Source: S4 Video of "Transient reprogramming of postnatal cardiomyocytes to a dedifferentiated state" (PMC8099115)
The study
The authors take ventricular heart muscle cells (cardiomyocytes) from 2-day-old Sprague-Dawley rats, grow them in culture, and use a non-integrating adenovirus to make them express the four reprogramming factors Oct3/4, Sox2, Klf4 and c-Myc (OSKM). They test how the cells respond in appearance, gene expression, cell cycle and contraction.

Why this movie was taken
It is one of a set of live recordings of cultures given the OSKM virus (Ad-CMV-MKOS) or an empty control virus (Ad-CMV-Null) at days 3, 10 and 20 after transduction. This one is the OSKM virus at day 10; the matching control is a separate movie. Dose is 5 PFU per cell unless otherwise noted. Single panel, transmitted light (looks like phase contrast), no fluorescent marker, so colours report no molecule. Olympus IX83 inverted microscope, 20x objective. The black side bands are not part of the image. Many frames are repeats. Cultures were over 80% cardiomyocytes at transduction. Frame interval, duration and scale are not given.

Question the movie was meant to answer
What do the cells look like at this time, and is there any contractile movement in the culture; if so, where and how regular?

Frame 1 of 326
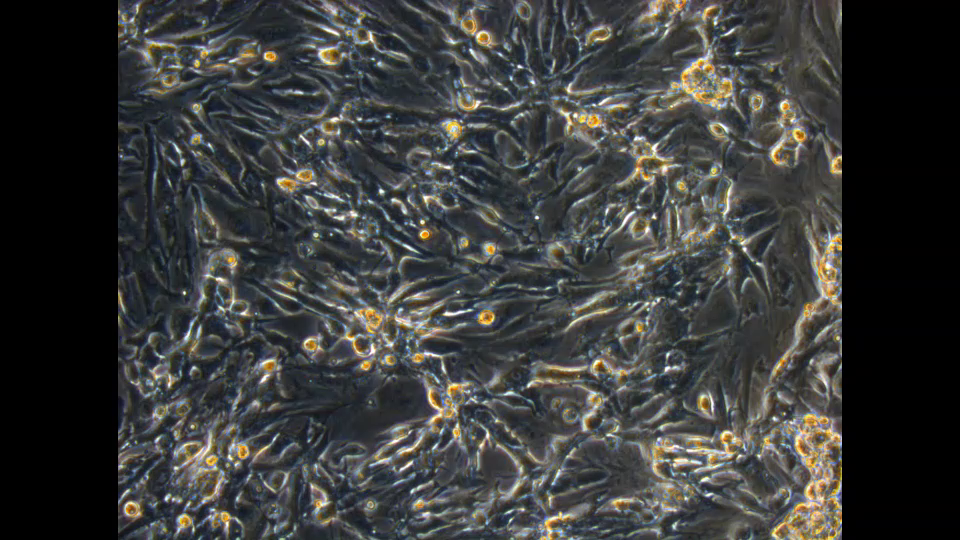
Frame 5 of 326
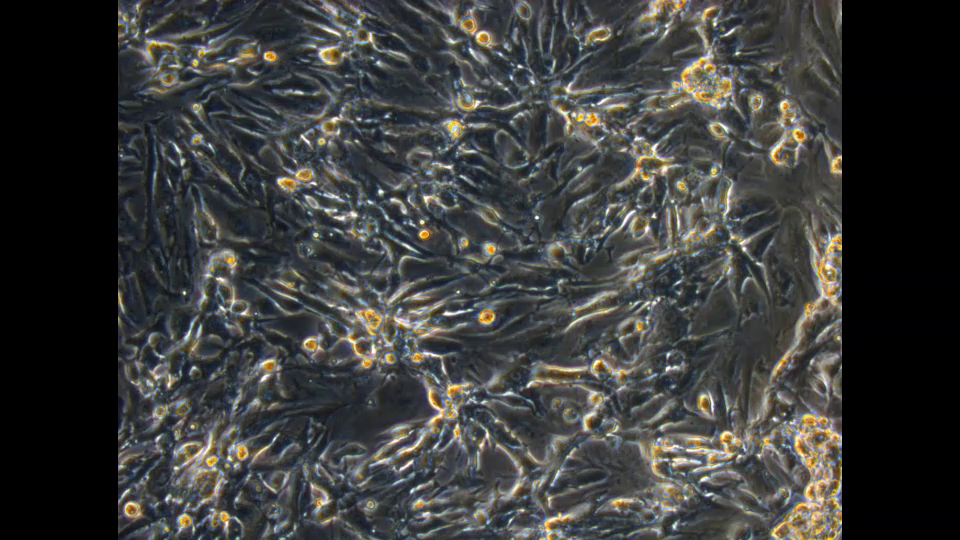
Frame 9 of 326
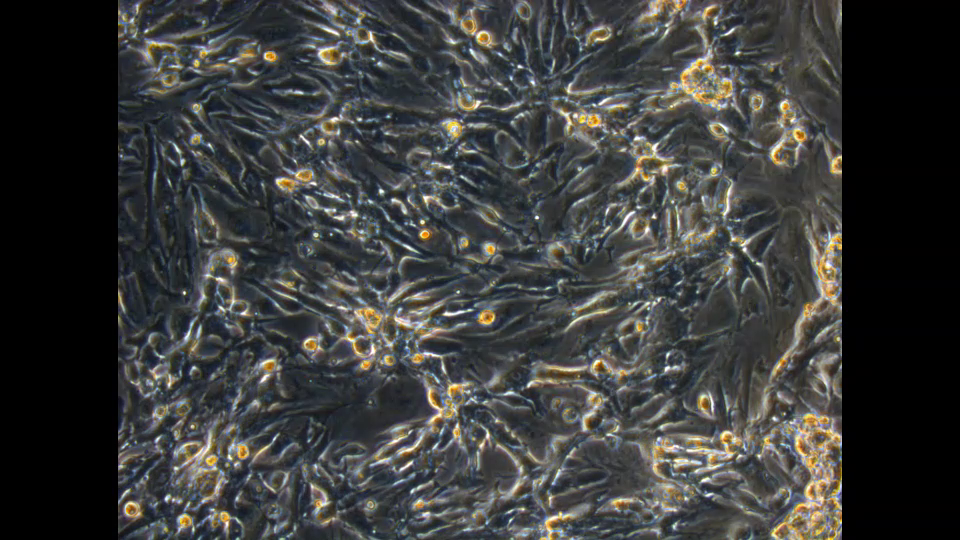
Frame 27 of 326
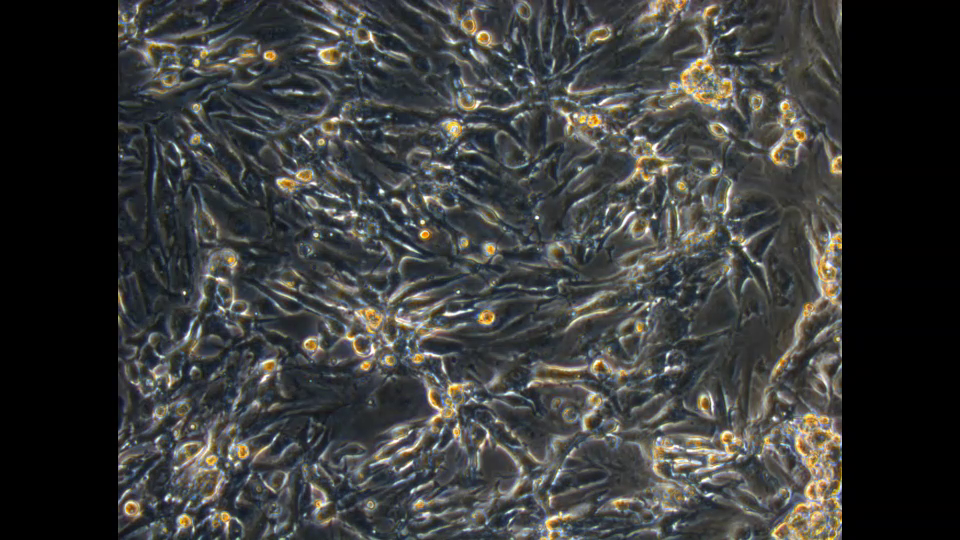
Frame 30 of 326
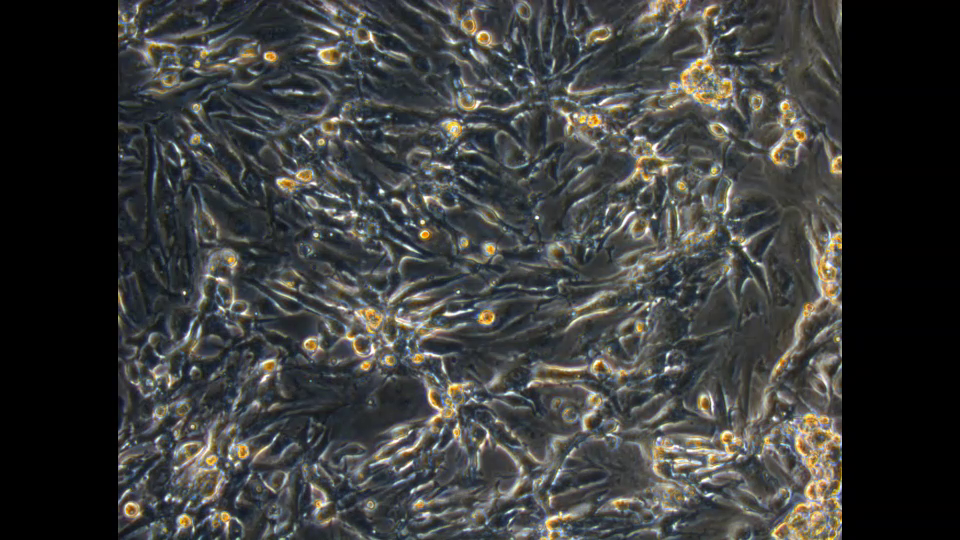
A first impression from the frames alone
Shortening repeatedly starts at the mound side and crosses the field. Seen: the mound side is already displaced in frame 1. At frame 74 it is nearer its peak than the far side, and at frame 233 only cells near the mound edge, and slightly the cord and star-shaped node, have moved. By frame 237 the whole responsive field is displaced. The onset of the beat near frame 136 is too fast to rank. Inference: one stable activation site lies in or beyond the mounds, so raised clusters may hold or adjoin the pacemaker. A lag visible at this frame rate would fit slow conduction, but the real interval is unknown.

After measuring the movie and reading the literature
Each beat starts on one side first
In reprogrammed rat heart cells that have begun beating again, three of the four filmed beats begin on the right side of the view slightly before the left; control-virus cultures also have a fixed leading side, and the film cannot show that the raised cell mounds are the pacemaker.

What cannot be tested comes first: there is no voltage or calcium signal, no wider view, no scale and no time base. The cause and the true starting point of the beat therefore stay open.

What is seen is solid but small. The movie has four irregularly spaced beats, sampled about once per rise. In three of four, the right side is ahead at onset. In the first image the left has reached 6% of peak and the right about 36%; at frame 75 it is 56% against 79%; at frame 234 the left is still while the right has reached 8%. The gradient survives a template taken only from the untested fourth beat and is absent from rest and relaxation frames. The fourth beat was caught at its peak. Near-peak frames show no consistent lead, as expected if the lag is short.

Local shortening itself carries the gradient once sideways shift is removed. I favour excitation entering from the right. Two of the four onset frames do show a slight vertical shift on the right, so some pull is possible, as are regional differences in contraction speed.

Are the mounds the source? In this movie, raised orange areas are ahead of what position predicts in one of four onset frames. A point outside the view fits as well as the edge. Other movies cut both ways. In the day-10 control the right mound leads in 11 of 11 beats, but left mounds are late in all 11. In the day-20 control the right mound lags in two early-phase samples and is slightly ahead in two later ones. Raised areas have small positive leads in most onset frames of four other movies. They may move early because fibres converge there. The mound pacemaker is possible, not supported.

Nor is this a mark of reprogramming. The three control-virus movies each have a stable lead side: right in 7 of 7 and 11 of 11 fitted beats, left in 4 of 4. That reversal also argues against a camera artefact. The day-20 OSKM movie is mixed: left in four of six beats, unclear in two, with one later frame reversed. The day-3 OSKM movie has one weak event with no clear direction.

The paper reports partial return of beating on day 10, without direction or origin in the passages, figures and supplements I read. The nearest paper I opened, PMC4452796, already shows spontaneous rat monolayers driven from restricted sites; PMC9541716 shows origins at preparation edges. What remains new is a leading side in three beats of one recovering OSKM field: real, and ordinary.

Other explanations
1. Regional differences in contraction kinetics with near-simultaneous excitation, about 0.12. For: only displacement is seen, one sample per rise; S6's stable patchy map (correlations 0.78-0.95 over six onset frames). Against: smooth side-to-side gradient and zero motion at left at frame 234.
2. Passive pull from outside the view, about 0.09. For: edge origin; about 0.1 px vertical shift on the right at frames 75 and 238. Against: gradient persists after translation is removed, and there is no shift towards the right edge at frames 2 and 234.
3. Camera line-scan or codec artefact, about 0.04. For: S1, S3 and this movie share the right-first sign; the camera is uncertain (Methods name an Orca ER, a check, yet the movie is in colour). Against: S5 reverses in 4 of 4, S6 mostly leans left, rest frames are null.
4. Frame 1 as tail of an earlier beat, about 0.01, bearing on one of the three beats only: its map matches onsets, not relaxations.
5. Mounds as pacemaker (a version of the best reading): about 0.15.

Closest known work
Nearest, PMC4452796 (opened): neonatal rat cardiomyocyte monolayers; calcium maps show mostly ectopic activity from spatially restricted sites, in a glass example one site only. Same: repeated spread from a fixed place. Differs: dye, wide field, 48 h, no OSKM.
PMC9541716 (opened): murine cultures on electrode arrays; spontaneous activity starts at the preparation edge and the site often switches; 29-30 cm/s in an example; plane fit to activation times. Differs: electrical, no OSKM.
PMC10920281 (opened): rat monolayers 151 mm/s, 127 mm/s with myofibroblasts beneath.
PMC6438583 (opened): 10-14 cm/s, about halved with 70% non-conducting cells.
PMC6864514 (abstract opening only): TBX18 3D pacemaker nodes overcome source-sink mismatch; lead for the mound idea.
What is left as new: only a motion-based lead side in three beats of one day-10 OSKM field. My searches found no paper mapping contraction onset in OSKM-treated cardiomyocytes.

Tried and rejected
Ranking beat 3 (already at peak). Templates: averaged peaks, global top frames, beat 3 only; the early-onset sign is the same in all, near-peak frames are not reliable. Point-origin fit cannot separate edge from beyond. Mound test by residuals: negative in this movie except at frame 234, small positive in S1, S3, S5, S6. Absolute conduction velocity: dropped. My earlier statements that S1 had no measurable beat and that S5's right mound always lags were wrong and are replaced. Late S1 beats (after about frame 130) not fitted because slow drift lifted their baseline.

